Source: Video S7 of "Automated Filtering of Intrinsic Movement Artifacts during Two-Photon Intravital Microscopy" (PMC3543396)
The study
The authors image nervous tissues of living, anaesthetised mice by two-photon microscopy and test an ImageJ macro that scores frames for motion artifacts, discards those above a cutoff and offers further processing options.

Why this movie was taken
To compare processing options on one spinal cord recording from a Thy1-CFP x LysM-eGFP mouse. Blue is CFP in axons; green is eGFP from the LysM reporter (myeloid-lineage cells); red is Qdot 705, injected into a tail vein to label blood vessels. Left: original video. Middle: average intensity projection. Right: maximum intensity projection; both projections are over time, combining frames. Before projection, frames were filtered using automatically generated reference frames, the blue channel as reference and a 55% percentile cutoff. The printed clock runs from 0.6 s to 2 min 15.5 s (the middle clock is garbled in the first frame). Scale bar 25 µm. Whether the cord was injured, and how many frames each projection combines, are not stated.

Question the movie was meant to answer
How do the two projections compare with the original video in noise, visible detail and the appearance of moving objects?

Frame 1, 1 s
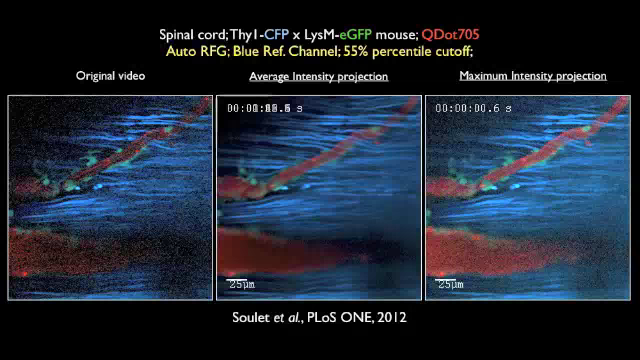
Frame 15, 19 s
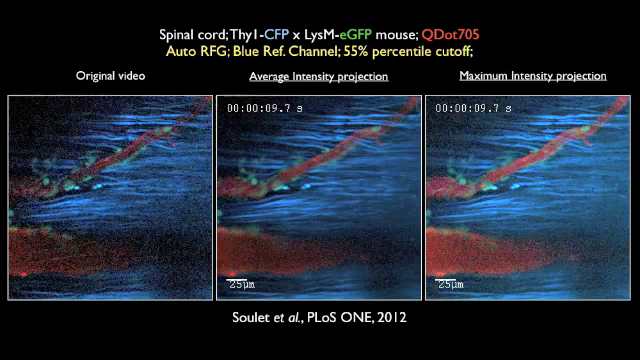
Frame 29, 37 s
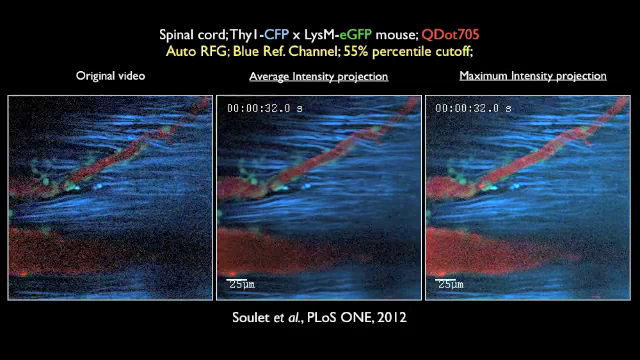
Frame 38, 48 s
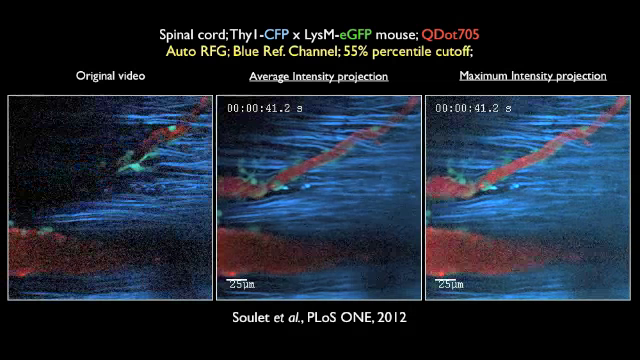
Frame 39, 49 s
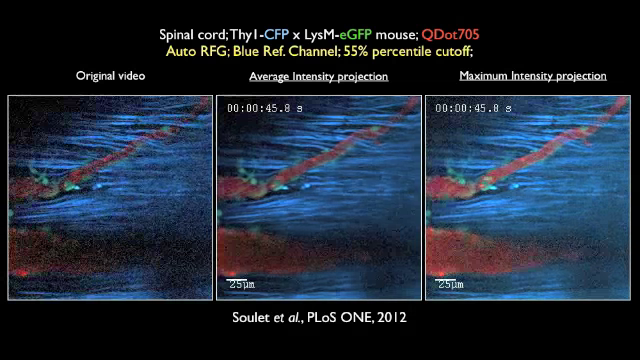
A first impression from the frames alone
The CFP beads at the bend and the bead row seen in jolts lie in line, as one fragmenting or beaded axon or small bundle might. Seen: two bright CFP beads lie in a dark strip beside the bend throughout. In the jolts at 48, 64, 78, 84, 91, 97 and 120 s, a row of small CFP beads, some ring-like or curled, appears farther along, beside the branched LysM cell. Both sets lie on nearly the same line, parallel to the axons, spanning very roughly 100 µm. At 91 and 97 s the farther bend bead and the row are in view together. Neighbouring axons are smooth. Known: axons break into ovoids during degeneration, and swellings also form in reversible focal damage. Inference: one superficial axon or small bundle may be degenerating next to myeloid cells, in an otherwise healthy tract. Chance alignment along the tract, nodes of Ranvier, or CFP debris inside phagocytes remain possible. Neither injury nor attraction of cells is shown.

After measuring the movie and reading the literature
Surface nerve fibres look beaded beside a vessel
In seven breathing jolts of one recording, the microscope shows the same short stretch of bead-like nerve-fibre pieces beside a blood vessel; a few damaged fibres are the likeliest reading, but neither the damage nor a link to the bright beads nearby could be tested.

What cannot be settled comes first: continuity in depth, change over hours, spectrum and injury history are needed to call this degeneration, and none is available in one plane and about two minutes of compressed video. 

What is seen: the cord is mostly filled with smooth, parallel CFP axons. Two bright CFP beads sit in a dark strip beside the vessel bend; the farther one continues into a mostly smooth streak in steady frames. During brief jolts the upper left goes dark and a row of small beads appears farther along the same strip. A template of the row from one jolt matches 6 of 6 other named jolts (NCC at least 0.57) and 0 of the 100 other frames (at most 0.38). The row is more beaded than all ten neighbouring bands on both its lines in 4 of 7 jolts, on one line in 2, and on neither in 1 (frame 76). It is a real, repeatable structure at one site.

Is it axonal CFP? Summed over the row, green/blue is 0.58-0.60, near axons (0.53-0.61) and unlike LysM cells (1.01-1.10). Against this, red/blue is slightly raised in the whole row (0.25-0.34 against 0.21-0.29) and more so in single beads. Video chroma loss can whiten small spots, but my simulation needs coarse blocks to match and also whitens a line. Axonal CFP is favoured; granules or debris in unlabelled phagocytes remain possible.

Is it one axon? That is weak. The row is two lines about 5 µm apart. In 3 of 3 measured groups the bend bead falls within 2 µm of the lower line but 7-8 µm off the upper one. In a narrow strip this is near a coin toss, and no beads bridge the gap. A small bundle of at least two beaded axons fits the row better.

Such damage is familiar. In contused YFP cord, swelling comes in 1-2 h and fragmentation in 3-6 h, while laminectomy-only shams stay intact, which counts against the surgery alone. Swelling with disconnection is described in mice with these CFP and LysM reporters under EAE, and phagocytes line laser-cut axons. The authors' own Video S10 shows far larger CFP ovoids. The source text examined does not mention the beads or state the injury state, and none of the figures opened (2, S2, S5) shows this recording. The row is not evident in the projections.

Verdict: observation confirmed; local damage to a few axons likeliest (about 60%); one-axon link about 15%; cause, progression and attraction of cells untested. Ordinary.

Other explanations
1) Bend beads and row belong to different axons, lined up by chance along the tract (about 50% or more for the link; compatible with damage in the row). For: two row lines, unbeaded gap, parallel tract, smooth streak from the bend bead. Against: co-movement, which any local tissue would show. 
2) CFP debris inside phagocytes (about 15%). For: left bend bead abuts a green LysM cell and is greener (G/B 0.90); one ring-like profile. Against: row has no integrated LysM-green excess; the branched LysM cell lies about 20 px (24 µm) away. Unlabelled microglia not excluded. 
3) Autofluorescent granules (about 10%). For: raised R/B in single beads and slightly in the whole row. Against: integrated G/B like axons; codec whitens small spots. Needs a spectral test, not possible here. 
4) Intact axons cut obliquely, nodes or varicosities (about 12%). For: jolts tilt and distort the plane. Against: same pattern in seven jolts, 5-16 µm spacing; nodal spacing is normally far longer (established knowledge). 
5) Pure motion or codec artefact (about 3%). Against: template match, and the pattern moves about 7 px between jolt groups whereas macroblock edges are fixed.

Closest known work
Nearest: PMC4519925 (passages opened), two-photon YFP-H dorsal cord; contused axons swell in 1-2 h and fragment in 3-6 h; laminectomy-only sham axons stay intact to 7 days. Same tissue and similar described change; differs in known injury and time course, and its sham argues against laminectomy alone as cause. PMC5865173 (passages opened): Thy1-CFP//LysM-EGFP//CD11c-EYFP cord in EAE with axonal swelling, disconnection and debris phagocytosis; same CFP and LysM reporters, known disease. PMC9005710 (passages opened): single laser-cut axons, endbulbs, phagocytes along the axon path. PMC6588497 (passages opened): review of acute bidirectional fragmentation. PMC5021937 and PMC7677840: search listings only. Left as new: only this unremarked instance at one site.

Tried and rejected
Automatic Hessian blob detector missed most visible row beads, including all of them in frame 66, so its zero medians in S6 and S1 are not used; absence there is by eye only. Single-bead colour was not accepted as proof of autofluorescence because of chroma loss, but the chroma simulation is itself only partly convincing. Local axon-angle estimates varied too much to strengthen the alignment claim.

